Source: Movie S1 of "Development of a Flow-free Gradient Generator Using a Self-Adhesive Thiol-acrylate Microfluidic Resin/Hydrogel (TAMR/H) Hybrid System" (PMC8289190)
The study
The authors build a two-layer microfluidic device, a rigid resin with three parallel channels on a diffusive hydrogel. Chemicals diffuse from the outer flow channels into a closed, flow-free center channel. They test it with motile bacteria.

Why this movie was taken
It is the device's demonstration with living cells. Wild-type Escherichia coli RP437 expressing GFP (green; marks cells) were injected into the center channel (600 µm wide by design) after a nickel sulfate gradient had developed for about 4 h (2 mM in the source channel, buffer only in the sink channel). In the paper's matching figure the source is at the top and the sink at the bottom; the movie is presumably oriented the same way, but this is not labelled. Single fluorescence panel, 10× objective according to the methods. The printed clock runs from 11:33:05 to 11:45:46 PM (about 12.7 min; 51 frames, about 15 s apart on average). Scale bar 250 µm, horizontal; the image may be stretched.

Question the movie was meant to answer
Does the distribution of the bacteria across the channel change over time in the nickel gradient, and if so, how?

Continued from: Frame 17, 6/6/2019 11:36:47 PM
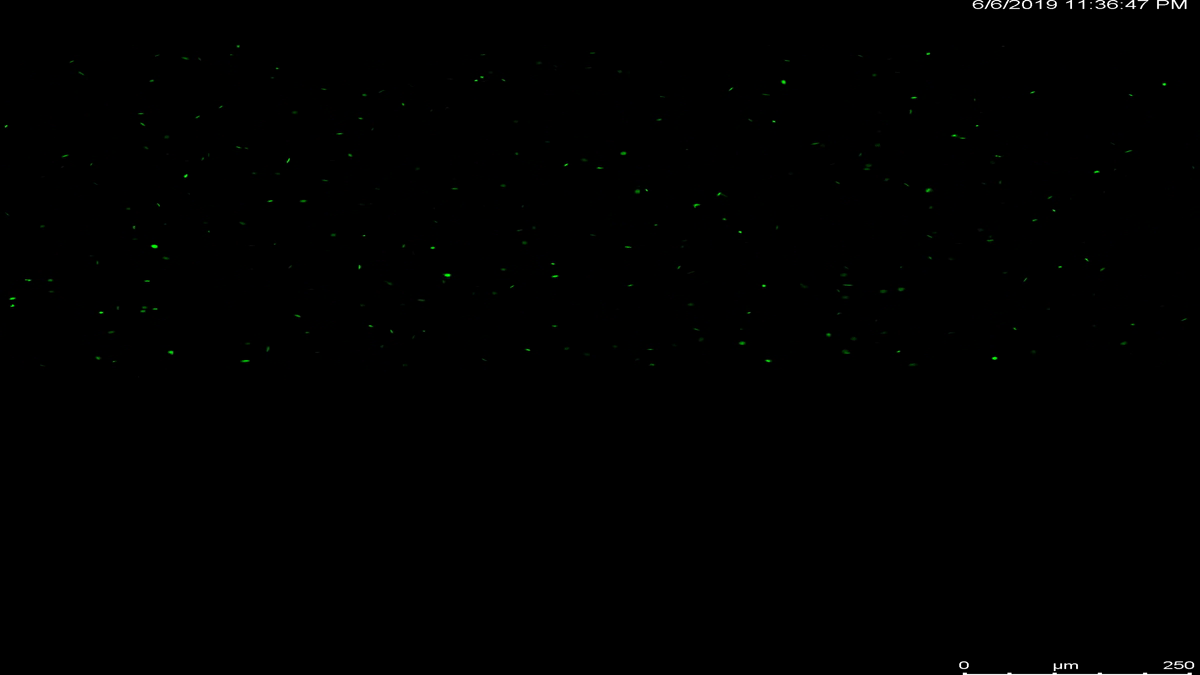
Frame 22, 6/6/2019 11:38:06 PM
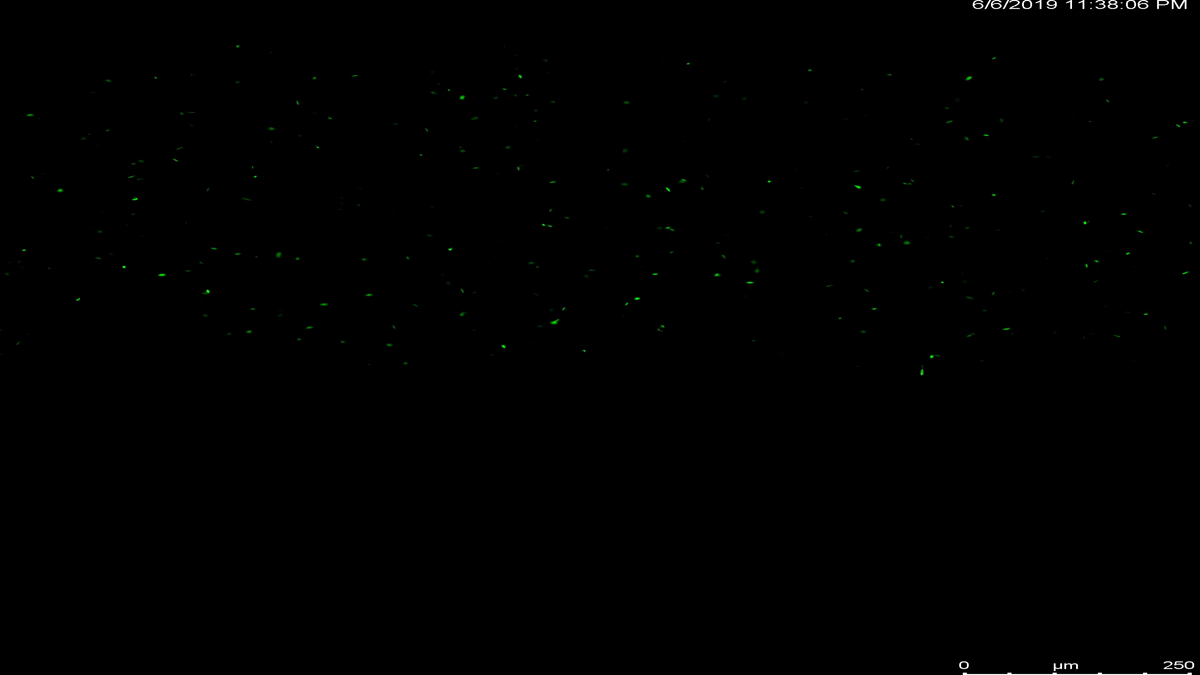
The population is still mixing, and nearly six minutes into the recording nickel has produced no strong sorting. Swimmers fill the channel on both sides; a brief run of cells in the sink-side half broke up within about 16 seconds, and the strip right beside the sink wall is now rather sparse, opposite to a repellent build-up. The source-side third still holds slightly fewer cells than its share, as before, but the lean has not grown.

The speck that arrived at the presumed source wall at 11:35:59 has now stayed put for about two minutes, so it is probably a stuck cell. It also shows that the view is steady and a fixed cell would be recognizable, so the others really are moving.

A bright, elongated cell, or two touching, now points into the sink wall; it may be a swimmer that has just run into it.

If nickel is near 1 mM in mid-channel, its receptors may be close to saturation, which would flatten the bias; that is a guess.

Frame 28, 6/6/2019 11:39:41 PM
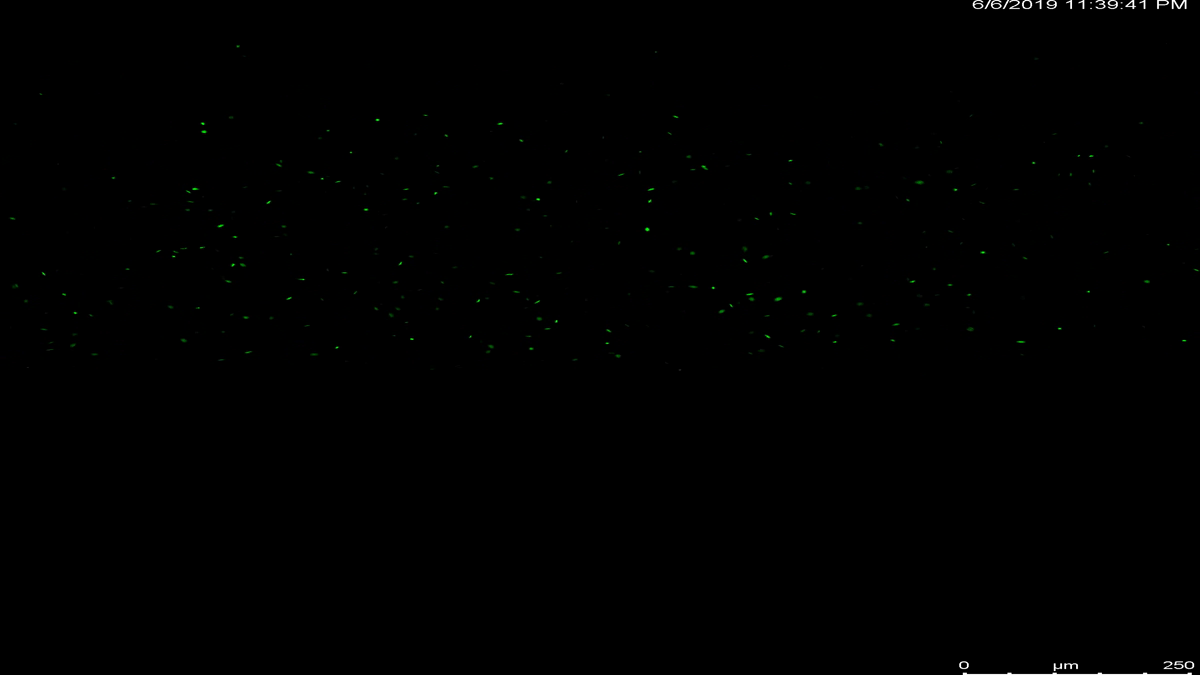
The population is now sorting: *E. coli* has largely vacated the strip beside the presumed source wall, roughly the nearest fifth of the channel. Cells still reached that wall half a minute into this interval; thinning began around 11:38:54 and has deepened over several frames, well beyond the earlier slight lean. The stationary speck at the source wall has not moved, so the view did not shift. The number of visible cells is nearly unchanged, about 260, and the sink-side half has filled, so the cells moved away rather than died or lost GFP.

This is the direction expected of nickel repulsion: cells heading up the gradient tumble sooner, so few reach the source wall. The rear edge of the population retreated about 100 µm in 80 seconds, roughly 1.3 µm/s. The late start suggests that nickel was rebuilding near the source after injection; unseen cross-channel flow is an alternative. My receptor-saturation guess now looks less likely.

The cell pointing into the sink wall stayed at least 16 seconds, then left, so it had only lingered.

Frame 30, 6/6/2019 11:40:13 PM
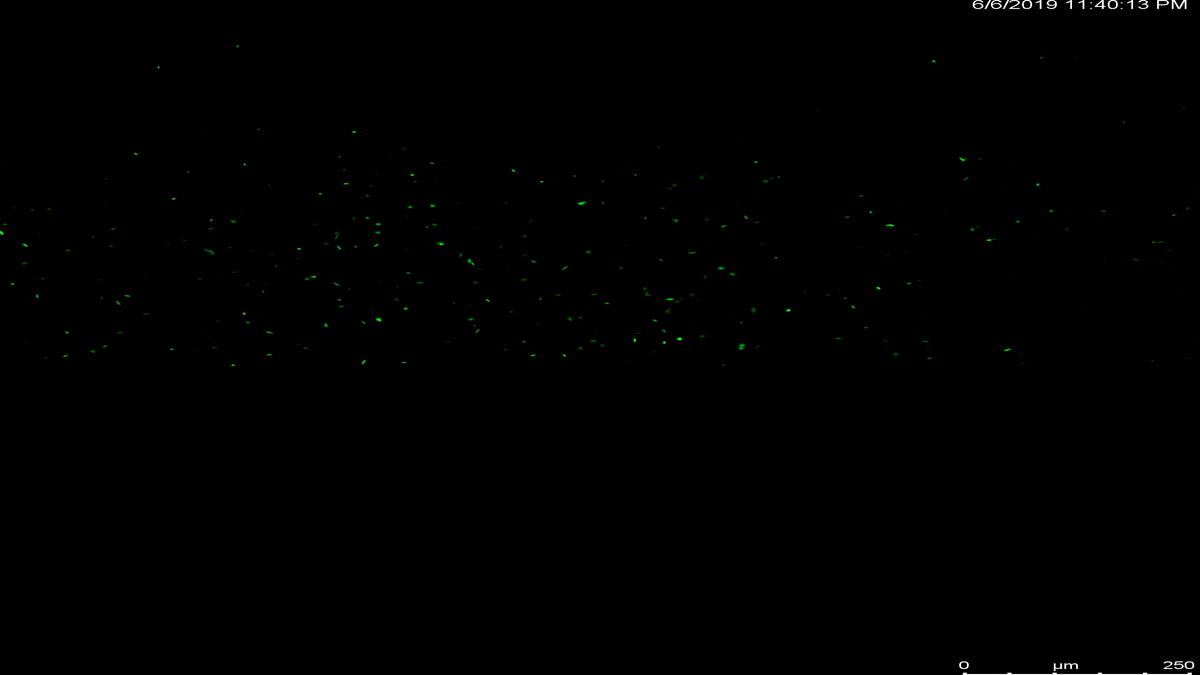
The population is being pushed further from the presumed nickel source. The sparse zone has widened from about a fifth to about a third of the channel, and most cells now swim beyond it. The edge moved in the same direction in both 16-second steps, retreating roughly 60 µm in all, while the speck at the source wall stayed fixed.

A few cells still appear inside the sparse zone, as expected if nickel biases tumbling rather than barring entry: a chance long run can carry a cell up the gradient before a tumble turns it back. Cells remain spread through the rest of the channel, with no dense band at the sink wall, probably because random swimming keeps dispersing them.

The speed of the edge, near 1.4 µm/s since thinning began, is not a measured drift of individual cells. Nickel spreading inward could also move that edge by bringing successive cells to a repelling concentration. Slow cross-channel flow remains possible, though the continued reshuffling shows that cells are still swimming.

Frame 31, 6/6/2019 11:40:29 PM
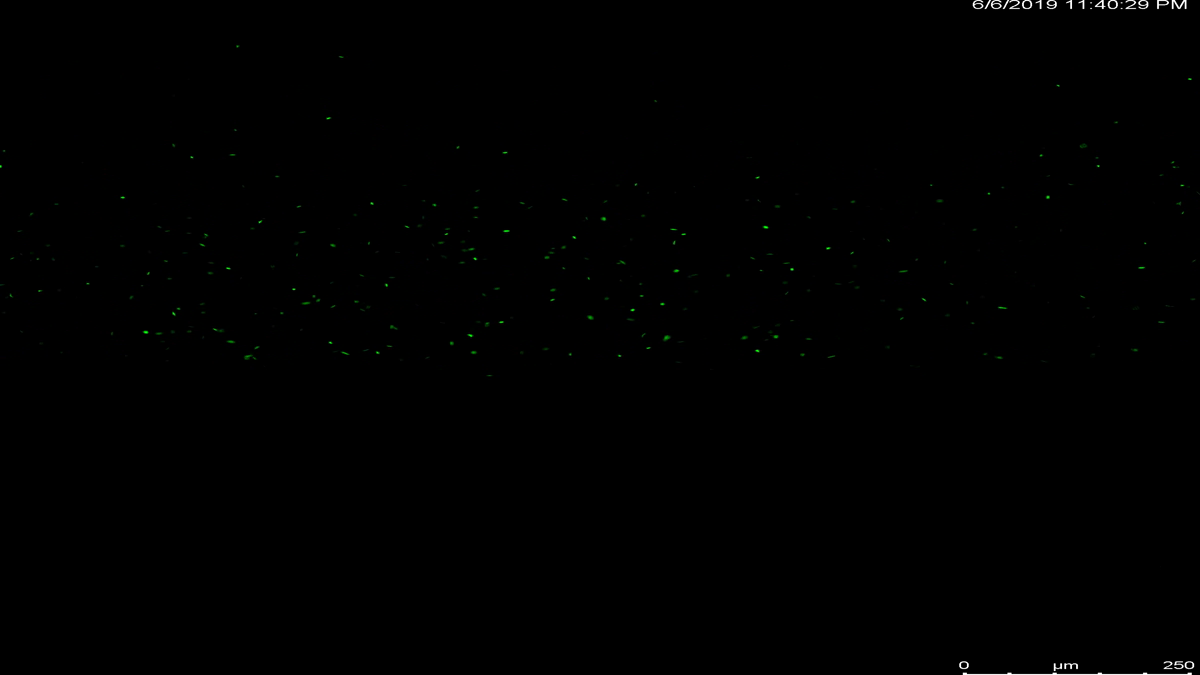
The population is holding its displacement away from the presumed nickel source. Only a handful of cells remain in the source-side third besides the fixed speck at the wall, and most swim in the remaining channel. The edge of the crowded region has moved toward the sink by perhaps 20 µm at most, which is within scatter, so the retreat may be slowing, though one interval cannot establish that.

The stragglers have mostly changed places in 16 seconds. Cells therefore probably still enter the nickel-rich side and leave again, and nickel has not simply paralyzed those that stayed.

Cells near the sink wall are loosely scattered, with no dense band. That fits a repellent bias working against random swimming, which spreads cells back up the gradient. One dim cell lies slightly beyond the usual sink-side limit, perhaps in a recess or shallow gap at the wall; a single cell does not show escape.

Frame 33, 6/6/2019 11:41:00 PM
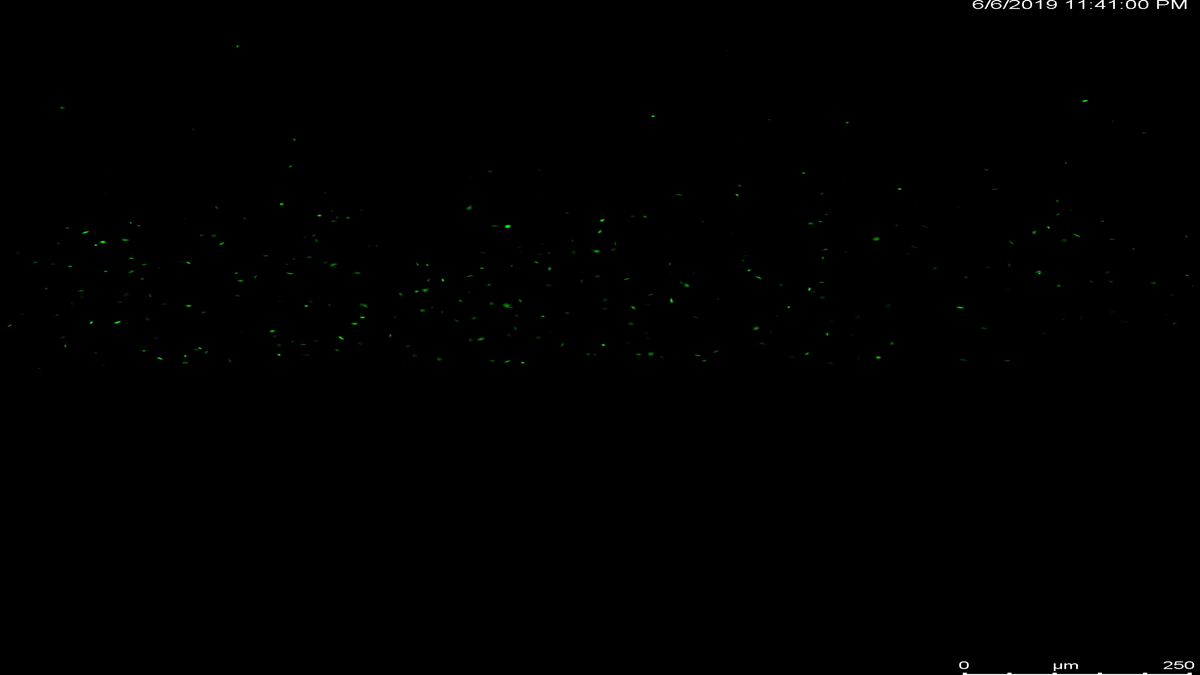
The population is still retreating from the presumed nickel source, so my suggestion that the retreat was slowing now looks wrong. Over these 31 seconds the edge of the crowded region moved roughly another 50 µm and now lies close to mid-channel. It is uneven along the channel, with cells still scattered further up in places. The stragglers beyond it have again changed places while the speck at the source wall stayed fixed, so cells still appear able to swim in the nickel-rich side.

The displaced cells are spread fairly evenly over the sink-side half rather than piled at its wall. A uniform bias across the whole channel should give density rising steadily to that wall. A nearly even spread behind a fairly abrupt edge instead suggests that repulsion is strong near the edge and weak beyond it, probably because nickel is still spreading inward and has not yet reached repelling levels there. Nickel is not imaged, so this remains a guess.

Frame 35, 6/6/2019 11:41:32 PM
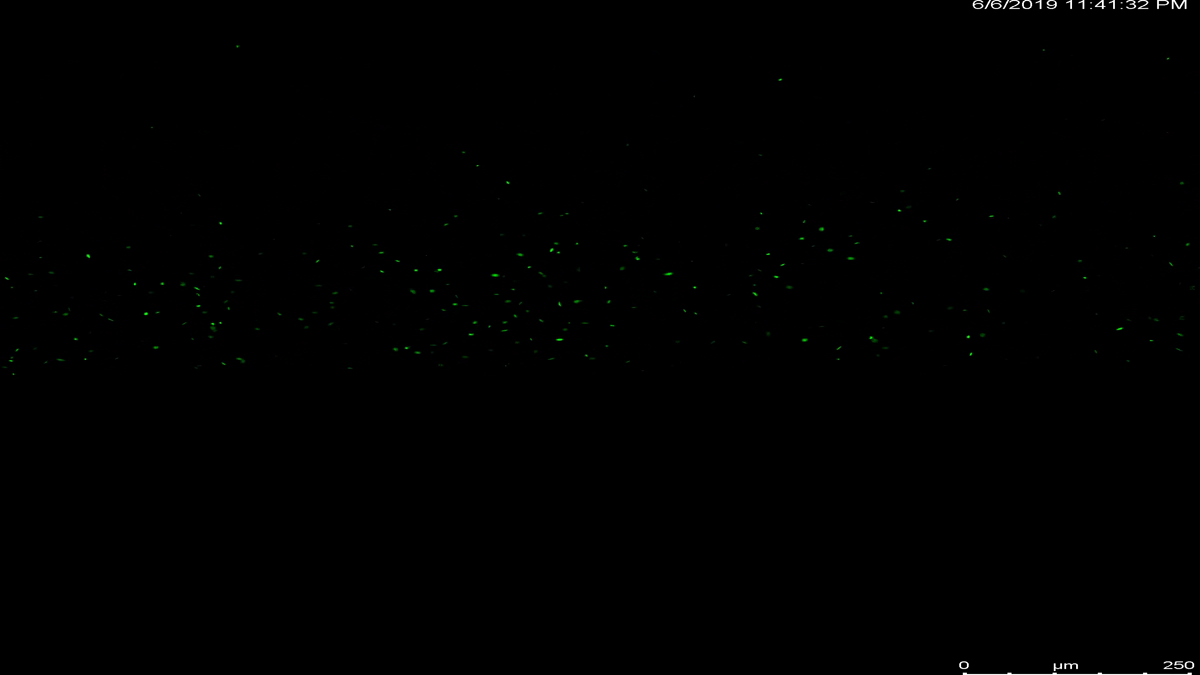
The population remains displaced from the presumed nickel source and is probably still edging away: most *E. coli* now swim in the sink-side half. Where the boundary is clearest it lies perhaps 20-40 µm further from the source than 32 seconds ago, although elsewhere along the channel cells still trail back past mid-channel, so the step is close to scatter.

A few cells have come close to the source wall, where only the fixed speck was obvious before. They probably swam there by chance, since nickel shifts the odds of tumbling rather than blocking entry, and none stays in a recognizable place long enough to suggest paralysis.

The sink wall still has no dense row. Cross-channel flow would tend to press cells against it, so flow looks less likely, though vigorous swimming could disperse a weak pile-up. The loose groups and gaps along the channel keep changing, as expected for chance crowding among swimmers.

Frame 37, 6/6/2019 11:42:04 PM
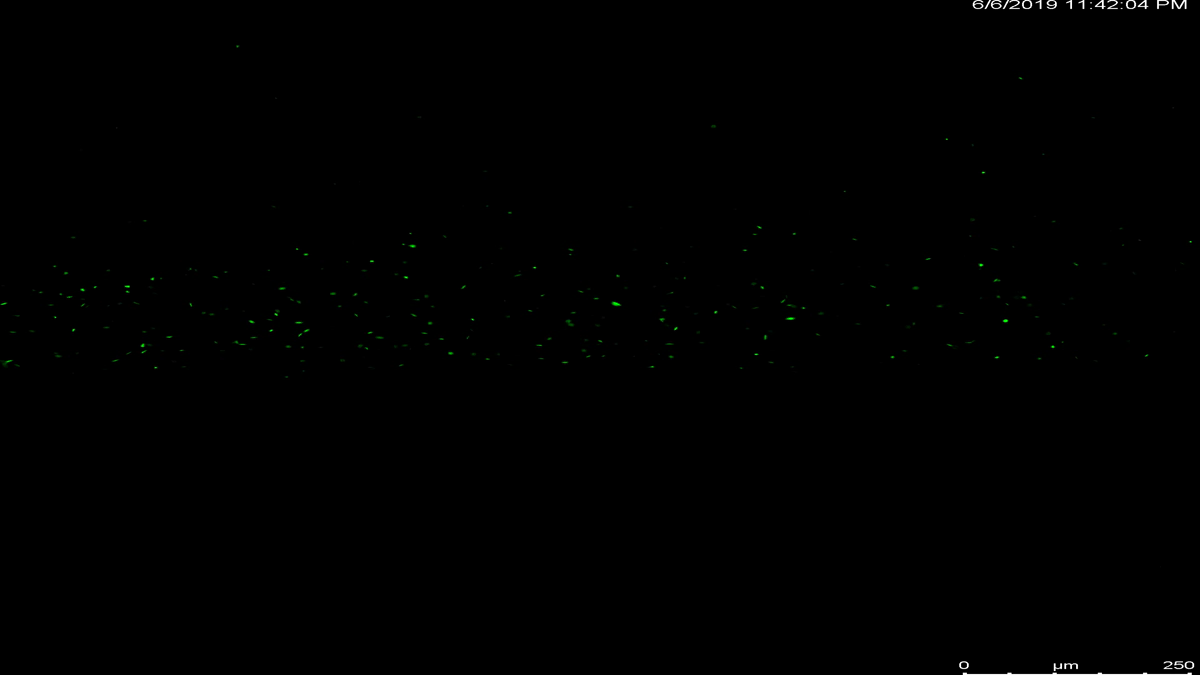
The population has been pushed further from the presumed nickel source, and nearly nine in ten visible *E. coli* now swim in the sink-side two-fifths of the channel. The upper edge of the crowd retreated roughly 40 µm, about half of it in the first 16 seconds and the rest in the next, so it is more than scatter, although cells still trail toward the source at one end of the view.

Since just before thinning began, the edge has moved about 240 µm in some 205 seconds, a mean near 1.2 µm/s. Its pace since 11:41:00, near 0.9 µm/s, is somewhat slower than the 1.3 µm/s at first. Slowing is expected if nickel spreads inward by diffusion, but also if random swimming increasingly opposes the drift as cells are crowded together, so the pace cannot separate the two. The number of visible cells is still about 250, so this is compression of the same population rather than loss.

The few cells on the nickel-rich side have again changed places, while the fixed speck stays put, so the stragglers are probably still swimming. The sink wall has no dense row, so the bias still seems modest beside random dispersal.

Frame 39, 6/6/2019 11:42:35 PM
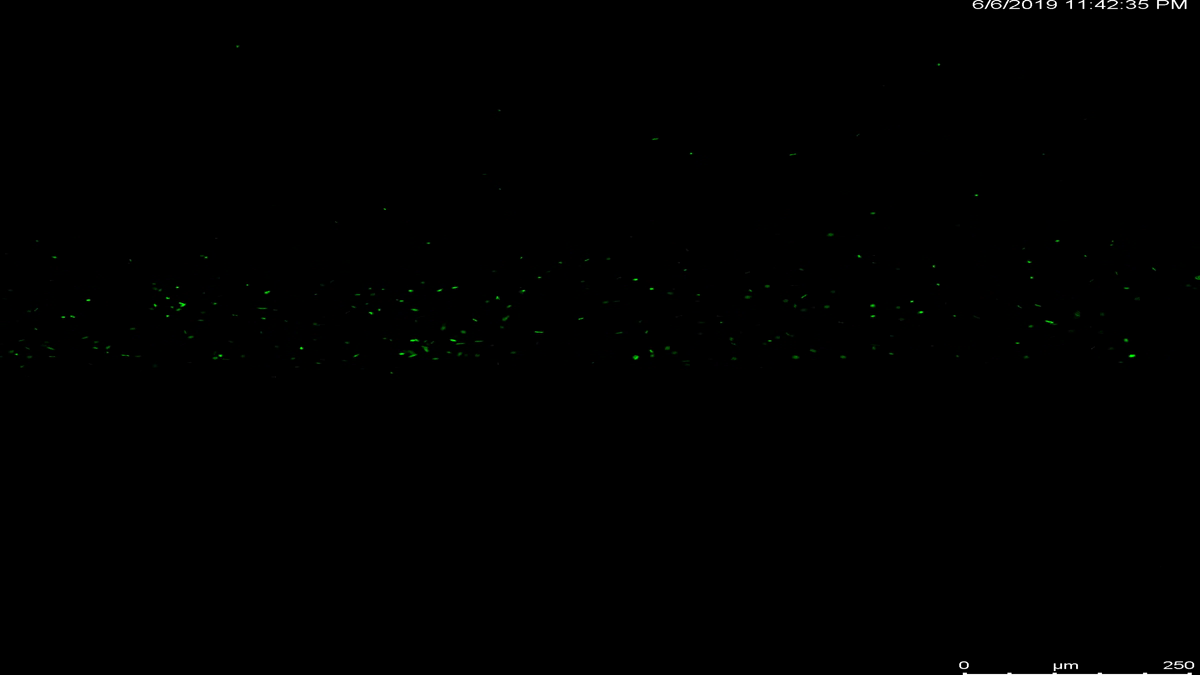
The population is still confined to the sink-side two-fifths of the channel and is probably being squeezed a little further. Along much of the channel the crowd's edge has retreated by perhaps 20-40 µm in 31 seconds, but at one end cells still trail toward mid-channel, so the step is close to scatter. Behind the edge the crowd is nearly even: each of the three strips nearest the sink, 60 µm wide, holds about the same number of cells, with no excess yet at the wall itself. Repulsion therefore still seems to act mainly at the edge, with little bias beyond it.

Two loose groups, one at the wall and one nearer the crowd's edge, were absent 16 seconds ago and are probably chance crossings, which become likelier as cells are packed into less space.

Most stragglers on the nickel-rich side changed places, but one faint speck that arrived there at about 11:42:04 has not moved since. It was not there earlier, so it is probably a cell that stopped swimming or stuck, whether or not nickel was the cause.

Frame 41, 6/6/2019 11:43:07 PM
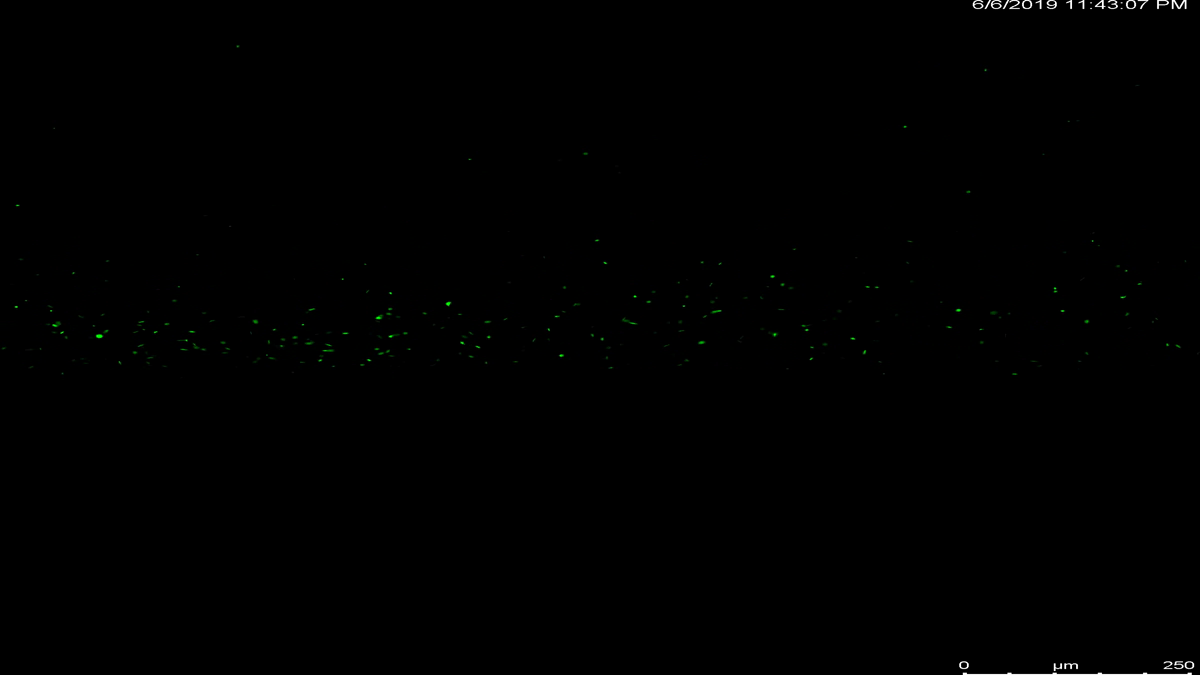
Nickel repulsion is probably still compressing the population toward the sink, but unevenly along the channel. Over one stretch, most *E. coli* now swim in roughly the sink-side quarter, with the crowd's edge 40 µm or more further from the source. Most of that step appeared in the last 16 seconds, so it needs to persist to count as more than scatter.

At the other end, cells are sparser and still trail back toward mid-channel, as in several earlier frames. The crowd's sink-side limit is about level along the view, so a tilted channel is an unlikely cause; perhaps nickel is spreading inward more slowly there.

An excess on the sink side is now emerging: the last fifth of the channel holds about 70% of visible cells, up from about 55% in 31 seconds, while the total is unchanged, so the same cells have been crowded into less space. They are spread through that strip rather than lined up on the wall, which suggests that neither wall trapping nor flow is pressing them against it. Most stragglers on the nickel-rich side have changed places again, apart from the fixed specks, so swimmers still appear to enter and leave.

